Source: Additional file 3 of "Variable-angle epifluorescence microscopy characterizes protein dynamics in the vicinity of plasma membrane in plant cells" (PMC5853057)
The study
The authors test variable-angle epifluorescence microscopy (VAEM), in which a laser enters at a steep sub-critical angle and lights a thin layer beneath the cell wall, for following fluorescently tagged proteins and organelles near the plasma membrane of intact Arabidopsis thaliana seedlings, 4 to 5 days old.

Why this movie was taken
It is one of a set showing individual organelles in the cell cortex. The caption says it shows Golgi apparatuses; the text links it to a line expressing the Golgi marker N-acetylglucosaminyl (NAG) transferase fused to GFP (the same marker is called an mCherry fusion elsewhere). No treatment is mentioned. Signal is shown in yellow on black, probably a display colour. Single panel, 30 frames. The tissue is probably cotyledon epidermis, but this is not stated for the movie. Other series in the paper use 200 ms between frames; the interval here is not given, and there is no clock or scale bar.

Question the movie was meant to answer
How are the labelled Golgi apparatuses distributed near the plasma membrane, and what, if anything, changes in their position or appearance over time?

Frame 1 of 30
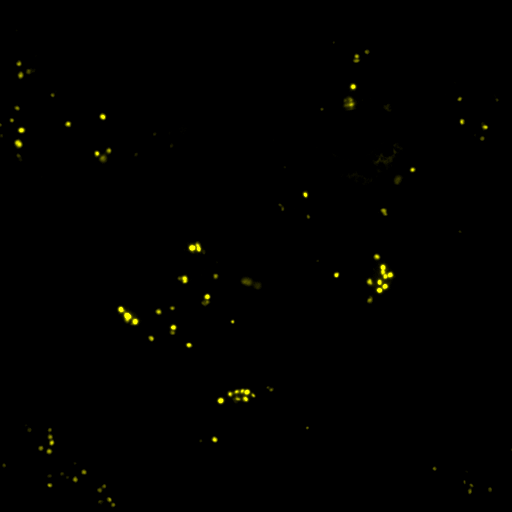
Each bright punctum is probably one Golgi stack, or a few too close to resolve, carrying NAG transferase, a membrane enzyme that processes N-linked glycans on secretory proteins. Plant cells have many separate stacks rather than a single ribbon beside the nucleus. In other plant work, these stacks stay close to ER export sites and are carried along actin by myosin XI, alternating between fast travel and pausing or wiggling. In a vacuolated epidermal cell, the vacuole squeezes the cytoplasm into a thin layer under the plasma membrane, so steep illumination catches stacks there with little light from below. The movie asks whether those cortical stacks hold their places, wander or stream.

For now, the stacks are unevenly distributed: some sit alone, some in pairs or short rows, and two groups pack about eight to ten stacks together, one as a compact patch and the other as an elongated cluster. Cytoplasm is probably thicker there, or actin has gathered them; a plastid or nucleus beneath is another possibility. The large empty areas probably lie outside the lit layer or hold thin cytoplasm without stacks, though the display drops its dimmest signal to black, so faint deep stacks there would be hidden. Dimmer, blurred bodies are probably deeper stacks, and a faint network may be marker in the ER. One frame cannot show motility.

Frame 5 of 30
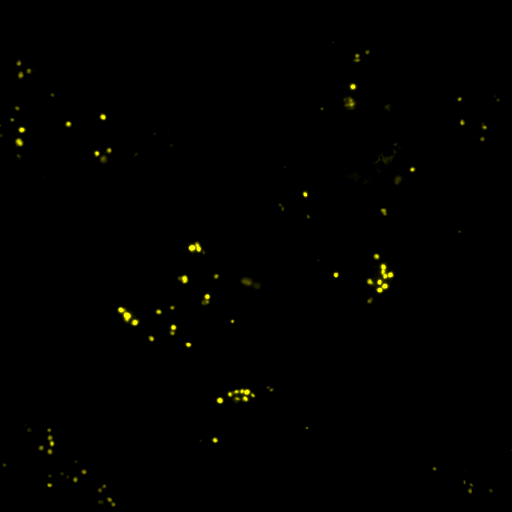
The cortical Golgi stacks are holding their places: over these five frames nearly every one stays within a fraction of its own diameter, and both dense groups keep their internal arrangement. The slight shifts differ from stack to stack, including opposite sideways nudges in two stacks near the elongated cluster, which hints at local wiggling rather than whole-sample drift, though they are close to the limit of what can be measured. None makes a directed run. If frames are 200 ms apart, as elsewhere in the paper, this is under a second, yet streaming at a few micrometres per second would have carried a stack past its neighbours. These stacks are probably paused, perhaps tethered to ER or actin.

The faint network changes its outline while nearby stacks stay put, which would fit ER tubules remodelling, but the signal is too weak to be sure. One stack near the field's edge looks brighter and rounder, and another dimmer, possibly from small depth changes.

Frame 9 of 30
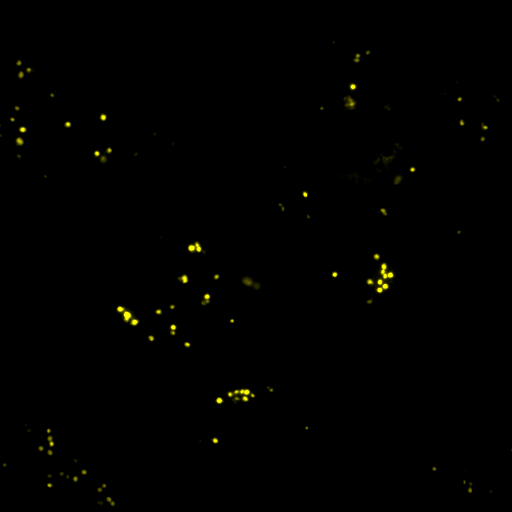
The cortical Golgi stacks remain held in place sideways, but a few now begin to change depth. A large stack near the field's edge loses about a quarter of its signal over these frames, while a small punctum below that edge group emerges where almost nothing was visible. The other stacks show no common trend, so these two are more likely leaving and entering the thin lit layer than reporting bleaching or a focus change.

An isolated stack beside the compact patch has shifted by about a fifth of its diameter while the patch keeps its arrangement. One near the short row of stacks creeps sideways, and some stacks near the field's edge shift the opposite way, which supports local wiggling over sample drift. No stack makes a directed run, joins a group or leaves one, so any myosin-driven transport is too slow or too rare to show over these nine frames. Both dense groups stay almost rigid, so their members are probably confined in the same cytoplasmic pocket or tethered to a shared ER or actin scaffold. The faint network keeps its location while its branches sharpen and fade, which fits ER tubules shifting locally, but noise could contribute.

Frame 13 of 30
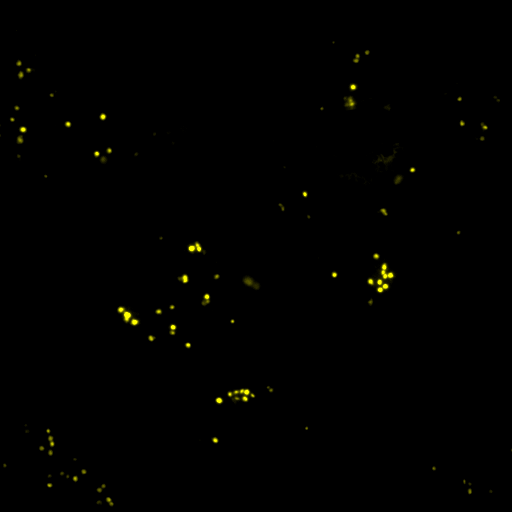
The cortical Golgi stacks are still paused, with none making a directed run, but a few now appear to move in depth. A large stack near the field's edge dims steadily over these frames and shifts slightly, while a barely visible punctum beyond the tight trio brightens a little. Bleaching or a focus change would push all stacks the same way, and most neighbours hold their brightness, so these two are probably sinking from and rising into the thin lit layer. A change in marker content is less likely this fast.

Sideways motion stays at a fraction of a stack's diameter. At the compact patch, one flanking stack and the dim one below it both edge the same way while the core stays fixed, so the group is not perfectly rigid; a shared strand of ER or actin could be shifting them. The stack at the end of the scattered group also creeps sideways. The faint network redraws its branches in place again, still consistent with ER remodelling.

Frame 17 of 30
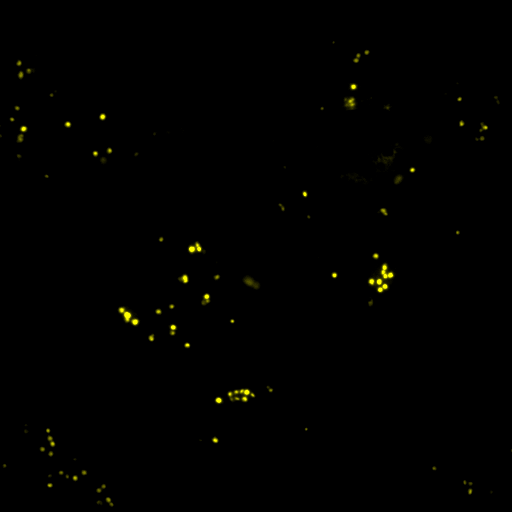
The cortical Golgi stacks are still held in place, but the cytoplasm around them carries stacks into and out of the lit layer in both directions. A faint, isolated punctum near the bright trio becomes about four times brighter, mostly in the last two frames, so it is probably rising toward the plasma membrane. So are a faint blurred body that appears above the network and two dim spots in the group near the opposite edge. The small trio does the reverse: its blurred member loses more than half its signal and one stack dims as it edges away from its partner, as if that patch of cytoplasm were sinking.

Both dense groups change slightly too. In the elongated cluster, a faint blurred tail at the end of the lower row is replaced by a distinct small punctum, probably another stack coming into the lit layer and closing that end of the loop. The flanking stack of the compact patch brightens, rounds up and creeps further toward the core, so it may be rising as well as being drawn in; a pulled or slackened tether would fit. A small bump on one stack of the scattered group shifts from its side to its top, probably a tiny neighbouring stack or Golgi fragment moving around it. No stack makes a directed run.

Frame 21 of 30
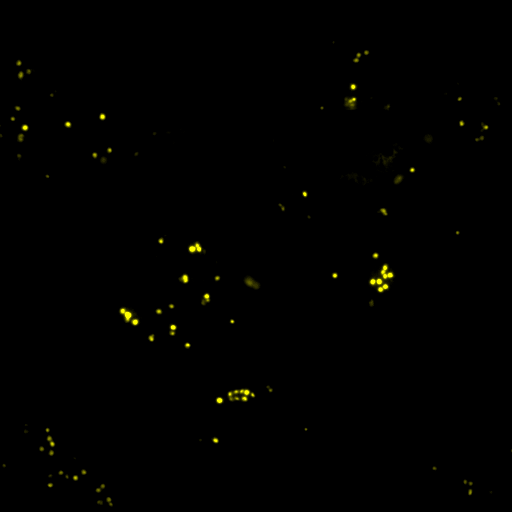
The cortical Golgi stacks are still confined, but several now creep steadily instead of only jiggling. The isolated stack near the bright trio more than doubles its signal as it edges slowly along, while the trio barely changes, which strengthens the reading that it is rising into the lit layer. The blurred body above the network also becomes clearer. In the group near that side's edge, two dim spots now part ways: one has faded again, so it was a brief visit, while the other keeps brightening beside its neighbour and is probably a stack arriving.

The flanking stack of the compact patch closes on its core until the two nearly touch, and the stack beside the elongated cluster edges toward that group, whose newly visible member also gains signal. At the opposite edge, a bright stack creeps by about a quarter of its diameter, while one stack of the small trio keeps moving away from its partner and dims. These small steps, in different directions, argue against whole-sample drift and probably reflect slow pulling by ER or actin, though no filament is visible. The mottled body below a bright stack shifts its brightest spot from one side to the other, perhaps several stacks changing depth within one pocket of cytoplasm. No stack makes a fast directed run.

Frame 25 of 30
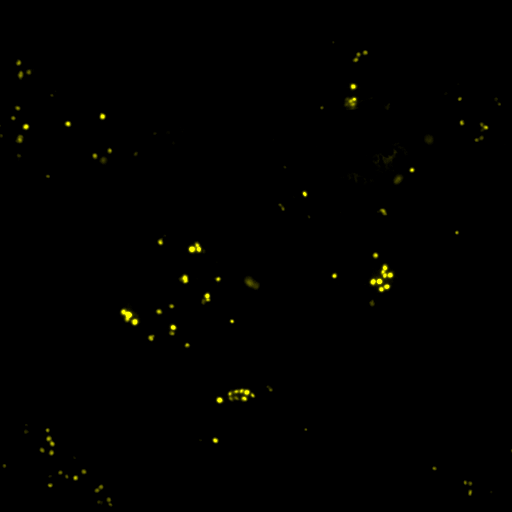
The cortical Golgi stacks remain confined, but small local movements are now changing the spacing within groups. In the bright short row, one end stack creeps toward the middle stack until their signals touch, while the other end stack stays put. This is more likely two separate stacks being drawn together, or overlapping in projection, than fusion. In the compact patch, the two lowest stacks nudge the same way while those above hold position, so any shared scaffold is probably flexible. The flanking stack of that patch no longer advances toward the core, so whatever drew it in has stopped or met resistance.

Depth changes also continue and can reverse. The large edge stack that had dimmed regains about half of what remained, so it was probably displaced from the lit layer rather than losing marker. Two spots in the group near the opposite edge brighten, while a stack at the lower end of the scattered group dims although its neighbours hold steady. The isolated stack near the bright trio keeps edging the same way but no longer clearly brightens, so its rise has probably levelled off. No stack makes a fast directed run.

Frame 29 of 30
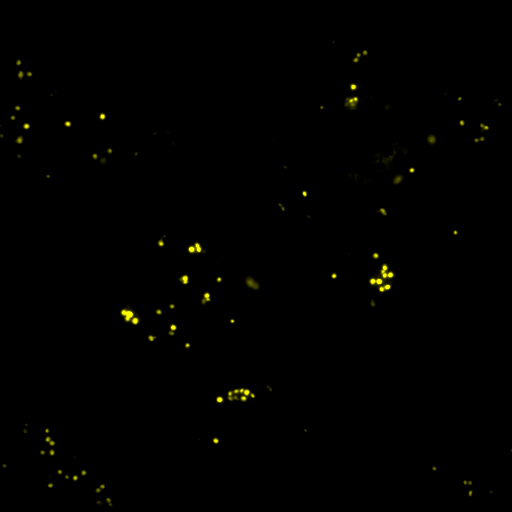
The cortical Golgi stacks stay confined, creeping locally and never making a fast directed run. The clearest change is the blurred body above the network, which more than doubles its signal and slides sideways by less than its own width while its bright neighbour stays put. It is probably a deeper stack or small cluster still rising into the lit layer. The blurred body of the small trio on the far side fades instead, so vertical movement differs between places, against a common focus change.

In the bright short row, the end stack keeps closing on the middle one until the two look like a single lobed body, while the third stack remains separate; close contact or overlap is still likelier than fusion. One stack in the loose corner group moves by up to half a diameter while its partners barely shift, and several isolated stacks creep in different directions. Slow cytoplasmic movement or loose tethering would fit, though actin and ER are unlabelled here. Both dense groups keep their overall arrangement. The stack at the lower end of the scattered group has regained a little signal; it had dipped and recovered earlier too, so this is probably a reversible depth wobble. The faint network only flickers in place.

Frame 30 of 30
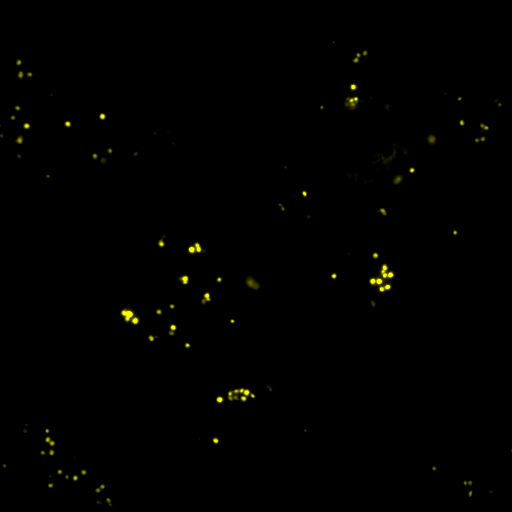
The cortical Golgi stacks stay confined through this last step, with both dense groups unchanged and the tracked stacks shifting no more than their usual jiggle. The tiny bump that has clung to one stack of the scattered group, moving between its side and top over roughly the second half of the movie, now sits visibly apart from it. It could be a small neighbouring stack or a bit of Golgi membrane held loosely nearby; one frame cannot show that it has detached for good. The mottled body and the faint network change their fine pattern again without moving.

Over the whole movie, the stacks therefore keep their uneven distribution, with slow local creep and probable changes in depth in many places but no streaming. In other plant cells, stacks alternate between pausing and myosin-driven runs, so these are probably in a paused or tethered state. Because the frame interval is unknown, the movie may simply be too short to catch a run. The elongated cluster's two rows enclose a dark gap, so its stacks may be lining an unlabelled organelle.

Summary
In plant cells, the Golgi is many separate stacks, here probably marked by NAG transferase, a glycan-processing enzyme of the cis and medial Golgi (PMC4282539). Other work shows stacks staying close to ER export sites and alternating between pauses and myosin-driven runs along actin. In this movie the stacks mostly paused. From frame 1 to 30, the two dense groups kept their overall arrangement, while other stacks jiggled or crept in differing directions; the typical net shift was about a fifth of a stack's diameter, and the largest, near the field's edge, about one diameter. Within groups, spacing changed slowly. A flanking stack approached the compact patch between frames 9 and 21 and then stopped, and one end of the short row touched its middle stack by frame 25 and blended with it by frame 29. Many stacks probably changed depth. A large edge stack dimmed from frame 5 to about 19 and partly recovered; the blurred member of the small trio faded to about a quarter by frame 17; a punctum near the bright trio emerged from frame 9 to 21; and a blurred body emerged from about frame 15 to 30. At 200 ms per frame, which is not confirmed, the movie lasts about six seconds.

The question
The movie answers the question partly. The distribution is clear: frame 1 shows single stacks, small groups and two dense clusters, separated by areas without detectable stacks, and frame 30 shows nearly the same pattern. Positions change mainly by jiggle and slow creep, with no fast directed run. Some stacks brighten and others dim while the typical stack stays level, which rules out general bleaching and probably reports movement through the lit layer; the brightest stacks are clipped, so changes in them would be missed. In other Arabidopsis cotyledon cells imaged the same way, stacks travel with cytoplasmic streaming, and drugs against actin and microtubules abolish the directed movement (PMC7322076). No drug is mentioned here, and mitochondria in a companion movie also mostly stay in place over 30 frames, so the quiet is probably not special to the Golgi. The movie cannot give speeds, true depth or mechanism, because scale, interval and markers for membrane, ER and actin are missing. It also cannot show whether pausing is typical.

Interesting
The elongated cluster forms two rows around a dark gap, clearest from frame 17, when another stack becomes visible at one end and closes the loop. Its stacks may line a plastid or other unlabelled organelle, or share an ER or actin scaffold. The arrangement is clear, but the cause is a guess. Chlorophyll imaging with ER and actin markers would test it.

Stacks in the same field behave differently: most members of the dense clusters barely move while some single stacks drift persistently. Clustering may restrain stacks, or they may belong to different cells. I am moderately sure of the difference. Long tracking with a membrane marker, then latrunculin B or myosin mutants, would separate these possibilities.

The mottled body holds several spots from frame 1, but its brightest spot shifts from one side to the other between frames 13 and 21, and by frame 30 two sharp puncta stand out. It could be a group of stacks changing depth, or one stack changing shape. A tiny bump likewise clings to one stack from about frame 12, moves along its rim and sits apart at frame 30. I am fairly sure of both changes but not of what these bodies are. Fast z-stacks with cis- and trans-Golgi markers would help.

